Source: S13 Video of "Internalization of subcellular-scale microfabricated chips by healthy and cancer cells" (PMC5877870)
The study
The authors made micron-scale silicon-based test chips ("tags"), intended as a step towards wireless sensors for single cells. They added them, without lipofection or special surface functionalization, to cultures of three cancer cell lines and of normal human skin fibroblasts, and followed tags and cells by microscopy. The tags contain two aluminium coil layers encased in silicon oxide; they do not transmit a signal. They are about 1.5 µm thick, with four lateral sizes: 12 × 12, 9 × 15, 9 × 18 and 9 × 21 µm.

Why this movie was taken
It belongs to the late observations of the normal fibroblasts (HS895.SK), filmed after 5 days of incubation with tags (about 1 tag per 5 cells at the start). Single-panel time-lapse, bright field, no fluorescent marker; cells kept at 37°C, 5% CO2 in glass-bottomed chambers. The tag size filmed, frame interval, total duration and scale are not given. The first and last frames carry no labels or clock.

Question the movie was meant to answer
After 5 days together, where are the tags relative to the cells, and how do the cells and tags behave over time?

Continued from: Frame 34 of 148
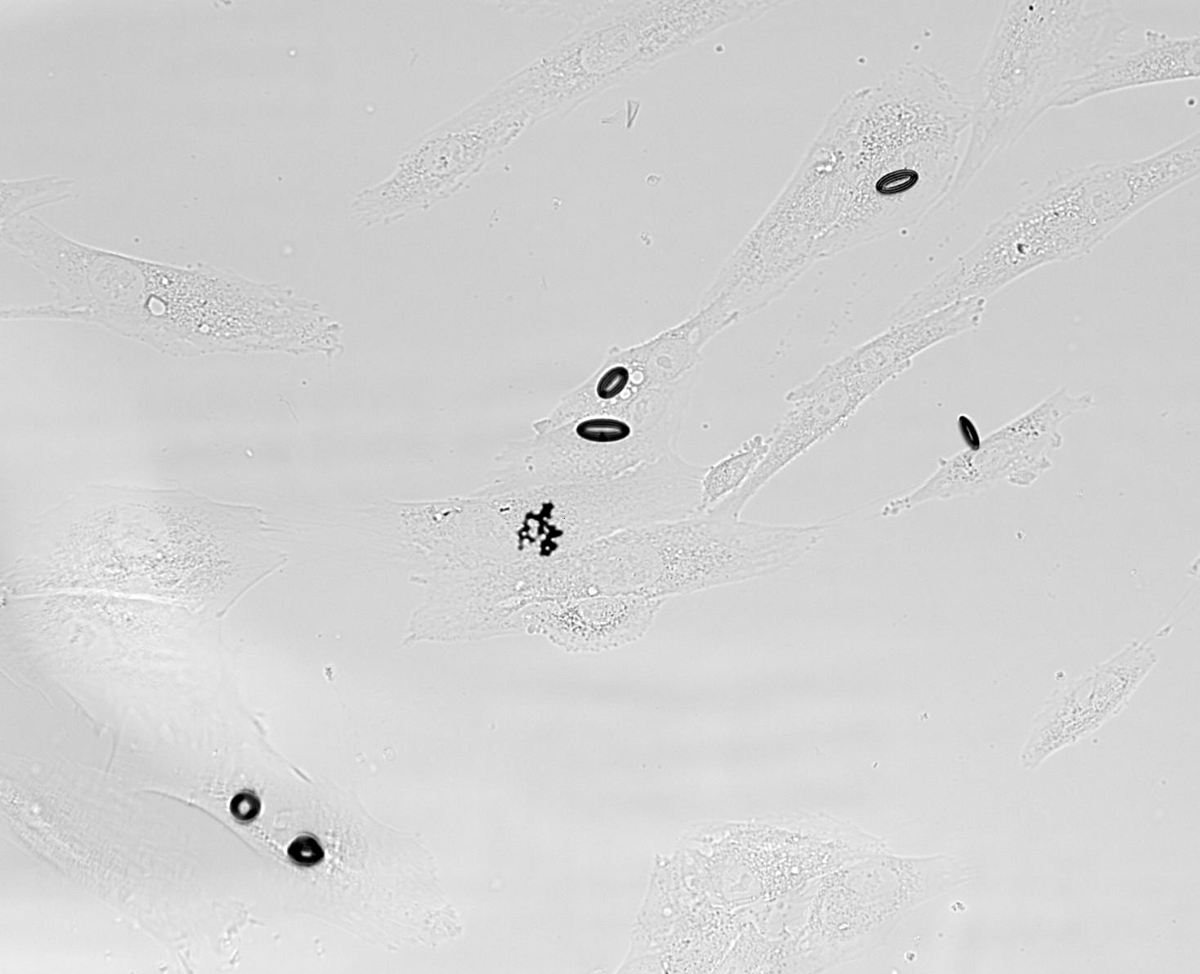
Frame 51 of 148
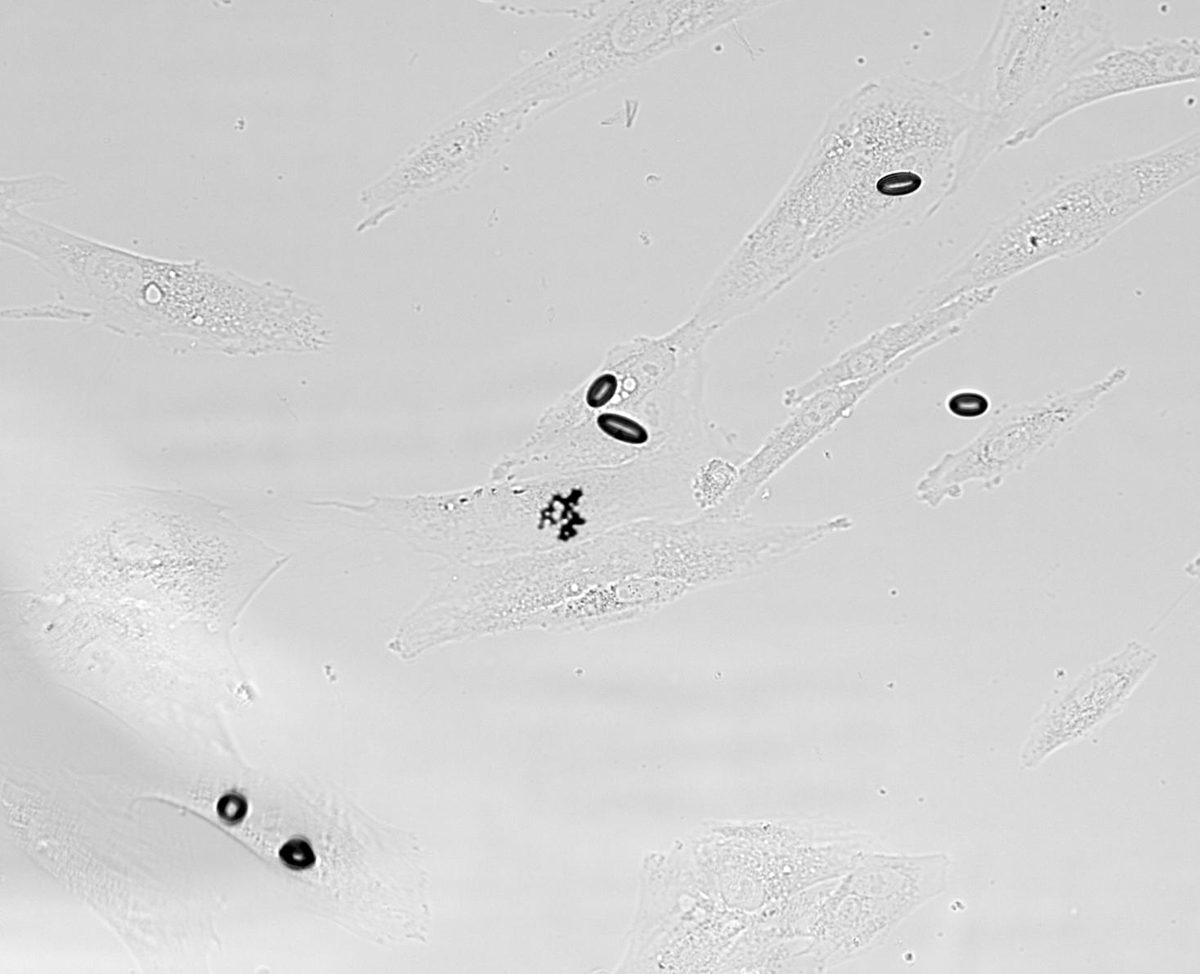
The narrow fibroblast now crawls as a whole and leaves its tag behind. Its front narrows into a longer tip beyond its earlier reach while its rear draws up, so protrusion and rear retraction are coupled again. The tag keeps rocking at the cell margin, swings briefly over the cell body at frame 46, and still meets the margin at frame 49. At frame 50 a gap opens, and by frame 51 the chip lies face-down on apparently bare glass, showing its full face for the first time. The edge contact has probably failed, and the plate has fallen from its edge onto the glass. This fits weak surface adhesion rather than uptake, although a fine membrane tether could be invisible here. The oval nuclear outline is now clear, confirming a whole cell.

The small granular cell on the central group's right rounds up by about frame 43, probably losing adhesion; early mitosis or damage cannot be excluded.

The angular cell's lower corner extends while the tag below turns and slides until the two tags almost touch. The cluster-bearing cell lengthens toward the left fibroblast, and its cluster moves the other way, still whole.

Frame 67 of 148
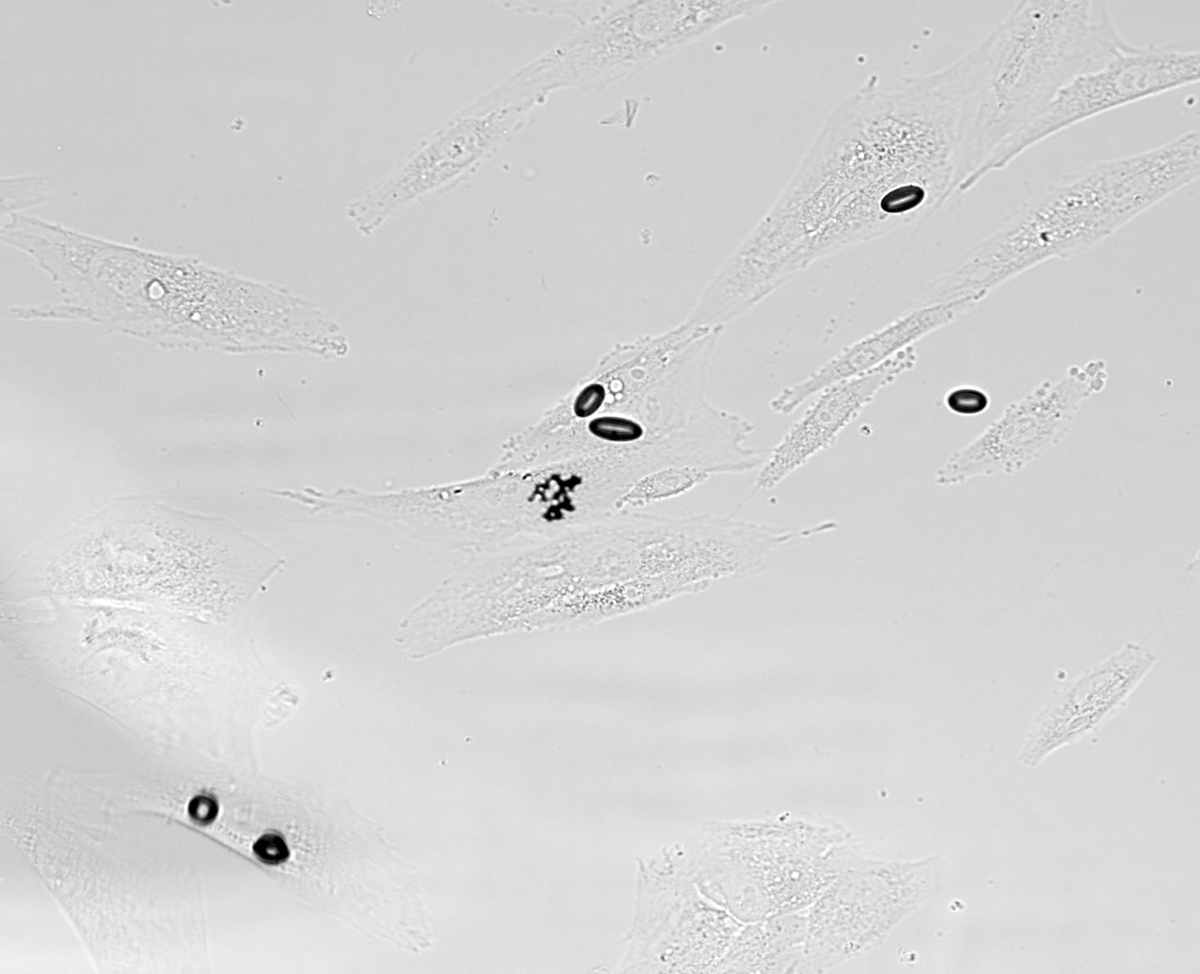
The freed tag is now nearly motionless while its former host keeps changing shape. The chip barely shifts or turns through frame 67, whereas the narrow fibroblast shortens by about frame 56, then lengthens again toward a blunt tip studded with small round beads, possibly blebs or retraction remnants. Rocking stopped once contact was lost, which fits cell contraction as its driver. But the chip also came to rest flat on the glass, where friction or adhesion would hold it against fluid flow, so the stop does not separate the two causes.

The small cell that rounded up re-spreads: it is compact until about frame 59, then flattens into a granular spindle with one oval nucleus and no second daughter, and crawls alongside the branched cluster, overlapping the cluster-bearing cell. That argues against death or mitosis and favours temporary loss of adhesion. Its slender neighbour pulls in a long process between frames 56 and 59, separating from the cells above as a short spindle with a beaded end, which fits contraction-driven tail release.

The paired tags travel together at nearly fixed spacing, and the angular cell's tag and vacuoles again shift together. The tag below them turns late, and the cluster-bearing cell extends its tip further.

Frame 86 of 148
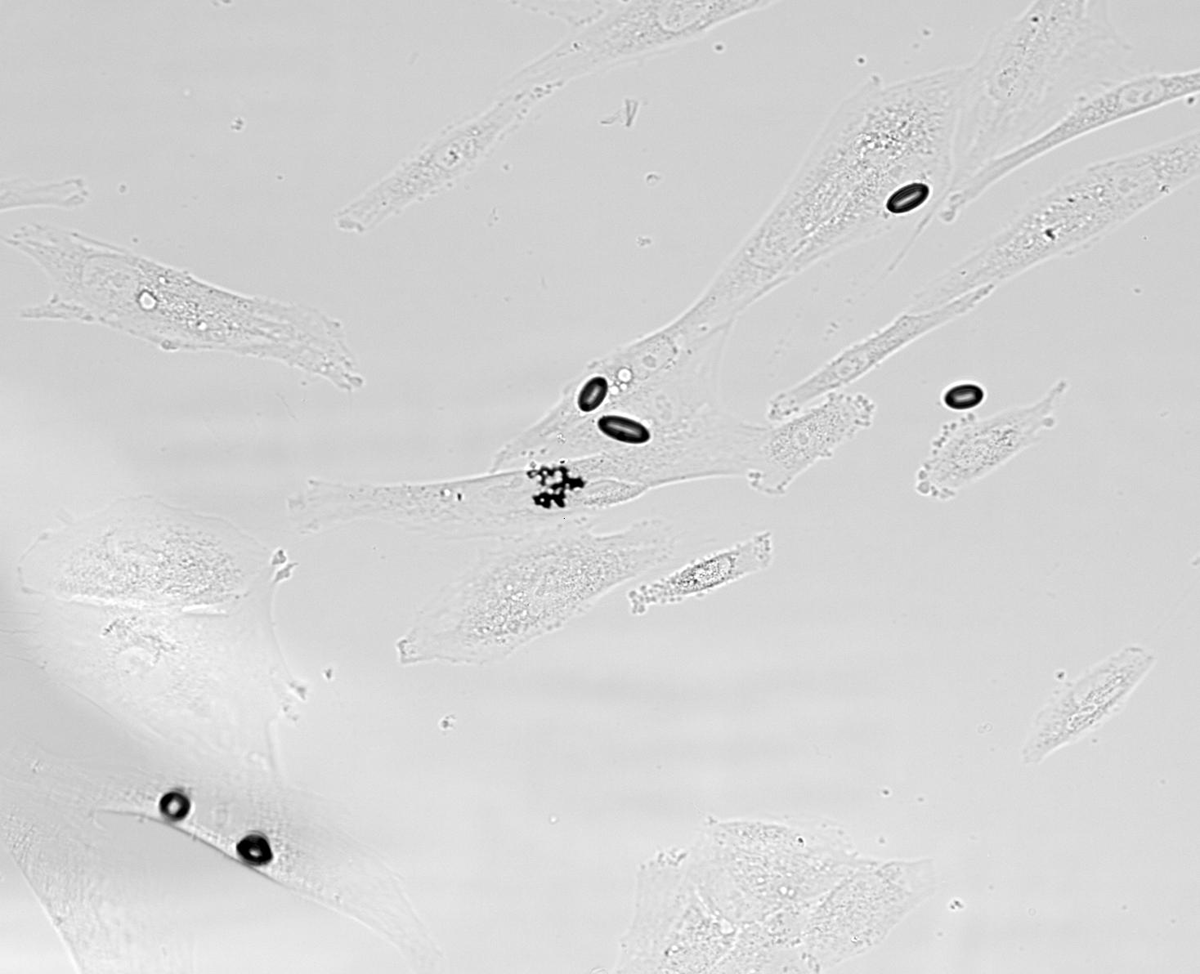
The large fibroblast beneath the branched cluster turns out to be two overlapping cells. A granular strip along its edge, with its own oval nucleus, extends an arm, slides off and is a separate compact spindle with ruffled ends by about frame 84, leaving a broad, spread cell with another nucleus behind. No rounding or cleavage preceded this, so these are two cells crawling apart, not a division.

The opposite happens beside the cluster: the small cell that had rounded and re-spread presses against the cluster-bearing cell, compacts at about frame 74, then flattens along its margin from about frame 80 until it is hard to tell apart, persisting as a thin spindle under the cluster.

On the left, the broad fibroblast's margin becomes a concave arc strung between small ruffled points, as expected when cortical tension pulls in membrane between adhesions. The cluster-bearing cell withdraws its thin tip, then spreads a blunt one, so its extension was not sustained.

The narrow fibroblast widens back toward its former tag until they nearly touch. The flat tag turns by roughly 10° and shifts a micrometre or two around frame 82, just after a small bleb bulges from the cell toward it, possibly from renewed contact or a hidden tether, so its release may not be final.

The paired tags move with their host but begin to spread apart. The tag below the angular cell turns away from its neighbour, which still travels with the vacuoles.

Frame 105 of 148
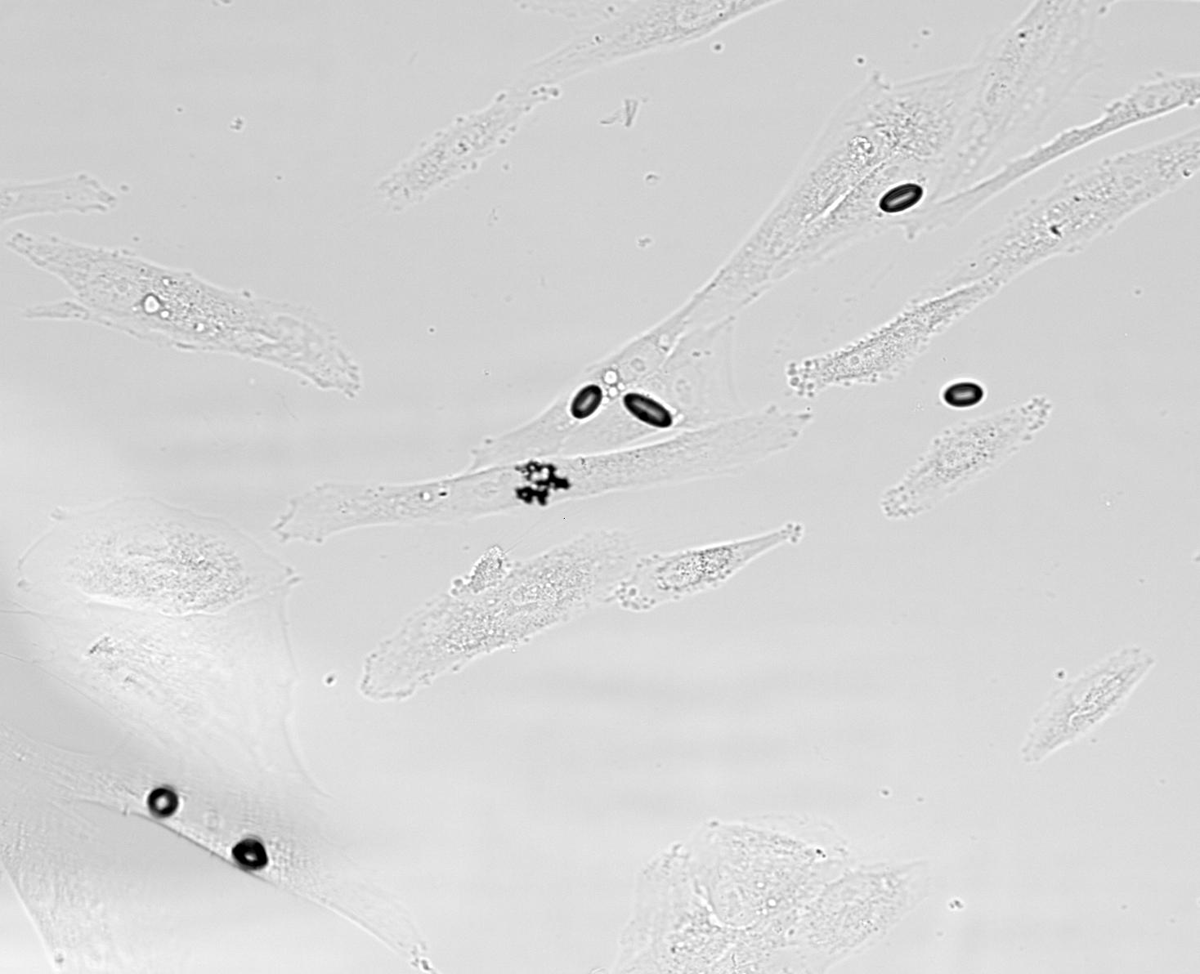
The right-hand end of the central group comes apart. The granular cell there lengthens over the neighbouring spindle, then between about frames 99 and 102 lets go of the cluster-bearing cell, which keeps a broad, ruffled end. The two neighbours now overlap as one granular spindle with a beaded tip, as expected after rear release, though their border is hard to follow.

The small cell pressed along the cluster-bearing cell peels off again. It shows as a spindle beside a bright seam at about frame 92, slides free by frame 97 trailing fine retraction fibres, and compacts into a blebby body with an oval nucleus that settles against the broad cell from about frame 98. Its unbroken course from the earlier rounding and re-spreading makes it a whole motile cell, not a shed fragment. The cluster stays whole with its original host.

The angular cell's tag and vacuoles shift together while the lower tag turns and moves the opposite way, toward a second nucleus. These tags probably belong to different cells.

The narrow fibroblast draws away from its former tag, which stays put, so the near-contact did not recapture it. The paired tags spread further apart, still on their host. On the left, the small ruffled points along the broad fibroblast's arc are drawn in.

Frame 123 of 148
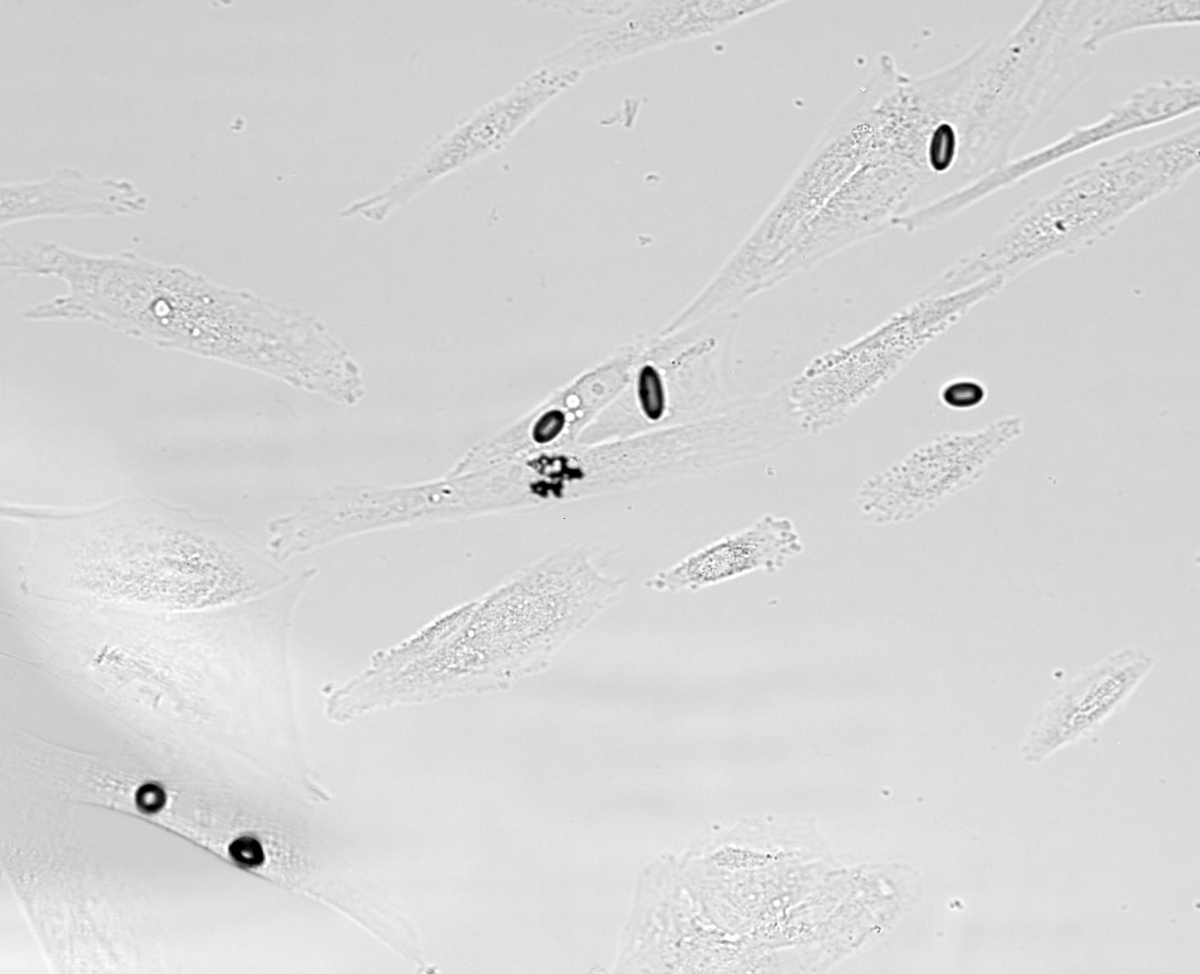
The angular cell moves its cargo as a unit and separates it from the neighbouring tag. Its tag, vacuoles and probably its nucleus shift together along the cluster-bearing cell, while the branched cluster drifts the opposite way. The lower tag stays behind and, after frame 117, turns by nearly 50° while lying flat. Small clear vacuoles now line its edge too and shift as it turns, so tag-side vacuoles are not peculiar to the angular cell. This strengthens the case for separate hosts, though shared motion still cannot prove uptake.

The large upper fibroblast's tail thins to a fine strand, probably under contractile pull. A thin process from the slender fibroblast beside it reaches its tag at about frame 111. Over the next three frames the tag turns about 50° in plane, then shifts away while the process extends past its old place. The neighbour may have pushed it, directly or by deforming the host, although the host's own forces could do the same.

The granular pair re-contacts the cluster-bearing cell around frame 111, when a nucleated body and a slender partner become distinguishable, supporting two overlapping cells; its end then broadens and draws back. The compact spindle leaves the broad cell by frame 120, its beaded tip now broad and ruffled, so its polarity has probably reversed, while the small cell lengthens along the broad cell's other side.

The released tag stays still while its former host shortens and re-spreads. The paired tags spread further.

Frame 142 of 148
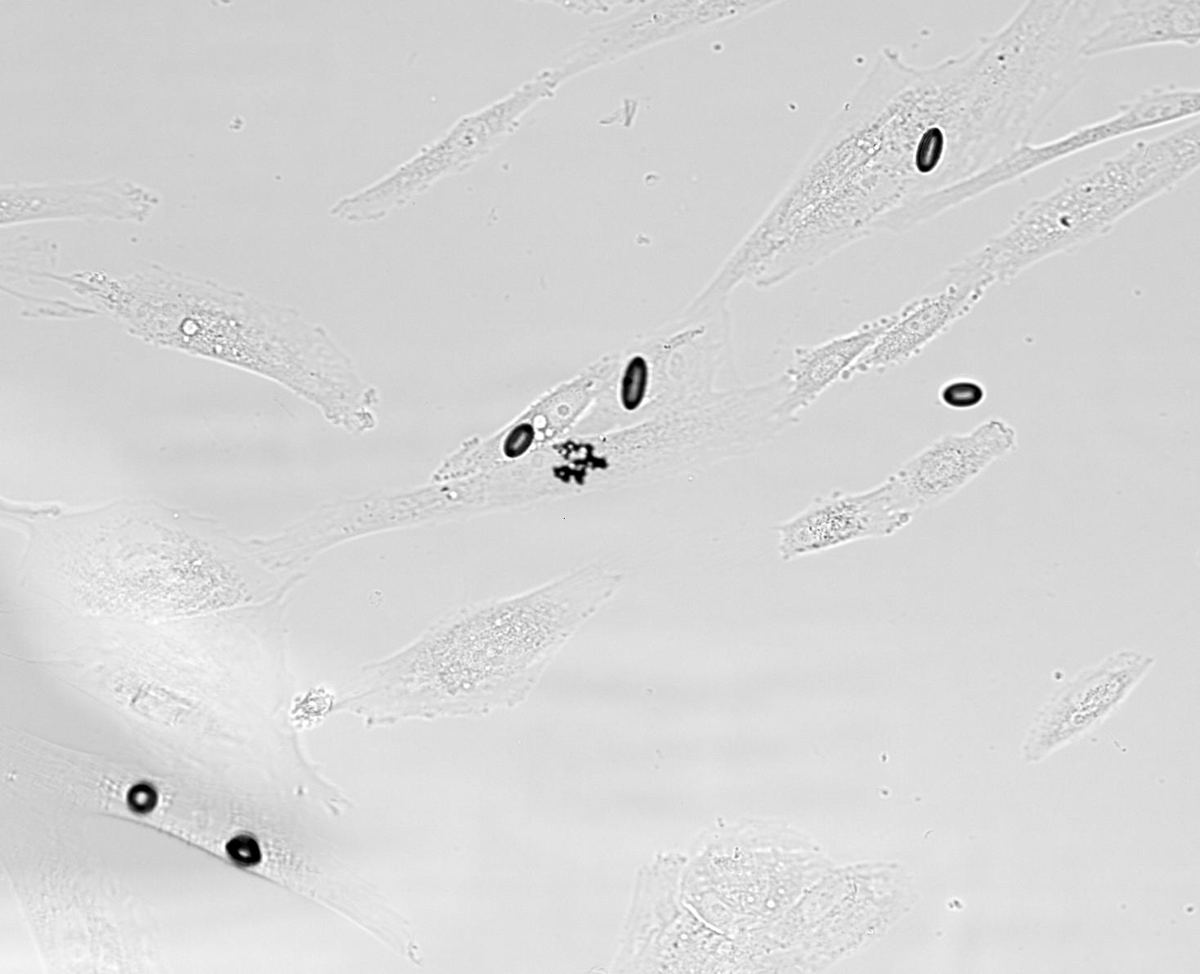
The compact spindle completes a crawling cycle. It stretches until its tail touches the broad cell again near frame 129, contracts into a nearly round, blebby body by frame 133, then re-spreads and meets the narrow fibroblast by about frame 139. Its ruffled end still leads, supporting reversed polarity, and the quick recovery fits rear release rather than death.

The small cell that had come from the cluster-bearing cell and lengthened along the broad cell slides off that cell's other end from frame 126. It rounds up on a short stalk by about frame 128 with an oval, nucleus-like outline inside, lengthens, then compacts against the left fibroblasts. It has therefore crossed from one neighbour to the next by repeated spreading and contraction, as a small, loosely attached cell would. The granular pair now resolves into two outlines with a bright seam between them, lying abreast from about frame 129 and front and back by frame 142, confirming overlap.

The angular cell's tag, vacuoles and nucleus keep moving together, opposite to the intact branched cluster, while the lower tag turns in plane and follows only partway, so separate hosts remain likely. The released tag stays still, and the paired tags spread further apart. None of the other tags is shed, and neighbouring cells remain motile.

